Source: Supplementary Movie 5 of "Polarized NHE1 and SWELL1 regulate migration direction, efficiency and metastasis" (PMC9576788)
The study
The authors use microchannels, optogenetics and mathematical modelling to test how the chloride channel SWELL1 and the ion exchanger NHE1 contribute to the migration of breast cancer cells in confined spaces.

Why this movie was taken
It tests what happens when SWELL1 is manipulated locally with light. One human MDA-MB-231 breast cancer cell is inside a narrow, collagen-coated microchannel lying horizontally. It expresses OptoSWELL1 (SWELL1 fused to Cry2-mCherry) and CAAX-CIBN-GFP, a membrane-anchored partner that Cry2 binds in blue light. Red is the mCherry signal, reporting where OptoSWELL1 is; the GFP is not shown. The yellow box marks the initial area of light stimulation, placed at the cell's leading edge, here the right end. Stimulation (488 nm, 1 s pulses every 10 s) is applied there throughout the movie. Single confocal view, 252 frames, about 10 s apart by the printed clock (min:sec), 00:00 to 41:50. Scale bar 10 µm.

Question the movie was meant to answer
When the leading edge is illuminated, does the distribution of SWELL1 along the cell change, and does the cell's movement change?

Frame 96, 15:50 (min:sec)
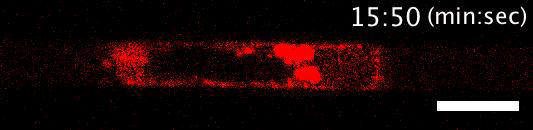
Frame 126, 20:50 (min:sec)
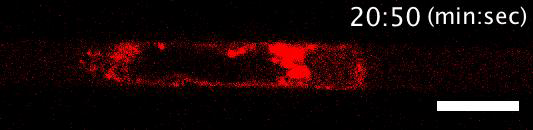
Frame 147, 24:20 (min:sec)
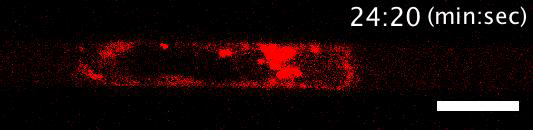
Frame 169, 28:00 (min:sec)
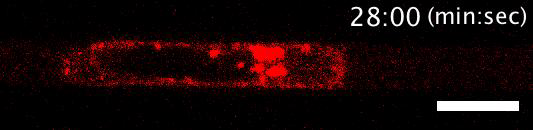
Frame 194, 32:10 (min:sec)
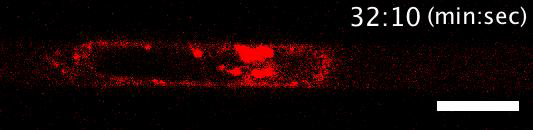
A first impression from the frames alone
The lit edge leaves the initial light zone at about the time the cell reverses. Seen: the old front retracts past the inner boundary of the initial box at about 17-19 min. Persistent spots appear beyond the old rear from about 16:50, and whole-cell reversal is clear by 20:50. If the light stayed where it was drawn, the reversed run from about 19 min to 41:50 happens with no cell edge in the light. The box is drawn only in the first few minutes, so the light may instead have followed the edge. Inference: with fixed light, the light would stall and reset polarity and the reversed run would be a self-sustaining state, perhaps helped by slow dark release of Cry2 from CIBN. With moving light, the run could be continuously driven. These are different mechanisms, and the movie alone cannot separate them.

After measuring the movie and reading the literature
Reversed cell outruns its originally lit zone
In the one movie available, after light at its front makes a confined cancer cell back up, the cell keeps moving until its lit edge is about 9 µm outside the originally lit area, but nothing in the movie or paper records whether the light moved with it or was still on.

The deciding tests cannot be run here: there is no stimulation log, light-off recording or fixed-area control. Everything below is one cell, the only OptoSWELL1 movie.

A breast cancer cell in a narrow channel is lit at its right-hand front. It stops, backs up and travels left. The first reader saw the retreating edge leave the drawn light zone and asked whether the backward run is then unlit.

The geometry is real. The box spans x=377-479 and is drawn, unmoving, for 25 frames. The edge passes its inner side at about 18:30-19:10, or 18:20-21:10 over all thresholds, and ends about 9.4 µm outside. The timing claim is loose. The lit edge retreats from about 04:00, the organelle cluster turns at 08:30 and the old rear near 13:20. Leaving the box comes last, as a consequence of a retraction already under way. Spots beyond the old rear start at 15:30 and become frequent near 19 min.

After the exit the signals are mixed. The organelle cluster moves at 25-29 µm/h. The right edge first slows from about 32-35 to 21-23 µm/h, then recovers to about 30; the left edge is too noisy to judge in short blocks. SWELL1 excess at the old front, corrected for overall bleaching, doubles by about 27 min and then falls with a 6-min half-time. Cry2 normally lets go of membrane-anchored CIBN in about 5 min of darkness.

The rise after the exit fits light that moved with the edge, as does the caption ('entire time period', 'initial area'). The later fall would fit light ending by about 30 min, the upper limit in Methods, although the movie lasts 41:50. Neither is clean. The rim changes shape, and the cell began with SWELL1 at its natural rear, so a reversed cell could enrich SWELL1 there unaided. Background, wall signal and the RhoA movies could not locate the light.

The paper reports reversal, but its traces end at 1040-1300 s, including the drug-treated cells, and no panel examined tests light-off or a fixed area. Persistence after transient light has been tested in HL60 cells: 6% reversed against 47% with continued light.

I judge light that followed the edge most likely (about 0.65, including light that followed and then stopped). A self-sustained unlit run of about 12 min or more has a probability near 0.3. The acquisition log would settle it. This is a reporting gap in one cell, not a new phenomenon.

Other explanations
Light followed, then ended by about 30 min (about 0.25). For: Methods ceiling; front excess half-time 6.0 min after 27 min while right edge and organelle mass keep -25 to -32 µm/h. Against: caption 'entire time period'; rim shape change; left-edge fit slows late (-10 µm/h).

Fixed light, self-sustaining run (about 0.2). For: no tracking in Methods; right edge slows after the exit; natural rear polarisation without directed light. Against: caption wording; front excess rises for 7 min after the exit.

Slow dark release or scattered 488 light as sole drive beyond the box (about 0.05). Release of about 5 min is short for a 22 min, 9.4 µm run.

Stage drift (under 0.05): walls moved about 1 px and rear morphology changes; x drift not directly measurable.

Light started only at 04:10, when the box vanishes. For: front signal and retraction change at about 4 min, and other panels mark stimulation start at 250 s. Against: Movie 7 shows its box for 26 frames after stimulation starts, and Fig. 2c has a ~200 s plateau before slowing. Open; it does not change the exit, but would shift a 30-min limit to about 34 min.

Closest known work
PMC9576788 (source, opened): same construct and light-driven reversal; plotted traces stop at about 1040-1300 s, persistence untested.
PMC8595366 (passages opened), nearest on persistence: optogenetic reversal of HL60 cells in straight channels; transient 12-pulse stimulation reversed 6% versus 47% with persistent stimulation. Different: neutrophil-like cells, receptor/Cdc42, seconds to minutes.
PMC5309899 (passages opened): CIBN-GFP-CAAX with optoGEF-RhoA, recruitment <10 s, dissociation ~5 min. Different: soluble cargo, not confined.
PMC12874148, PMC12113259 (search openings only): background.
What is left: the reversed run's geometry and late front-signal decay in one cell, with light position unknown; no new principle shown.

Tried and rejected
1) Light footprint in channel background near x=377 and 479: no step; no positive case, so not informative. 2) Recruitment border at x=377 along walls or mid-channel: none; signal follows the edge; again no positive case. 3) Movie 7 recruited signal as marker of the lit box: about 85% left of the drawn box at frame 41, but the measure reads 83% left before stimulation, so it is weak. 4) Front-signal decay as a light clock: no fall at the exit, a 6-min half-time fall from 27 min; confounded by rim shape and natural rear polarity. 5) My first reading, 'no slowdown at the exit', is withdrawn: the right edge slows, the organelle mass does not. 6) First left-edge tracer failed across the dark nucleus; replaced, still noisy in short blocks. 7) Front/rear crossing time depends on the measuring box.

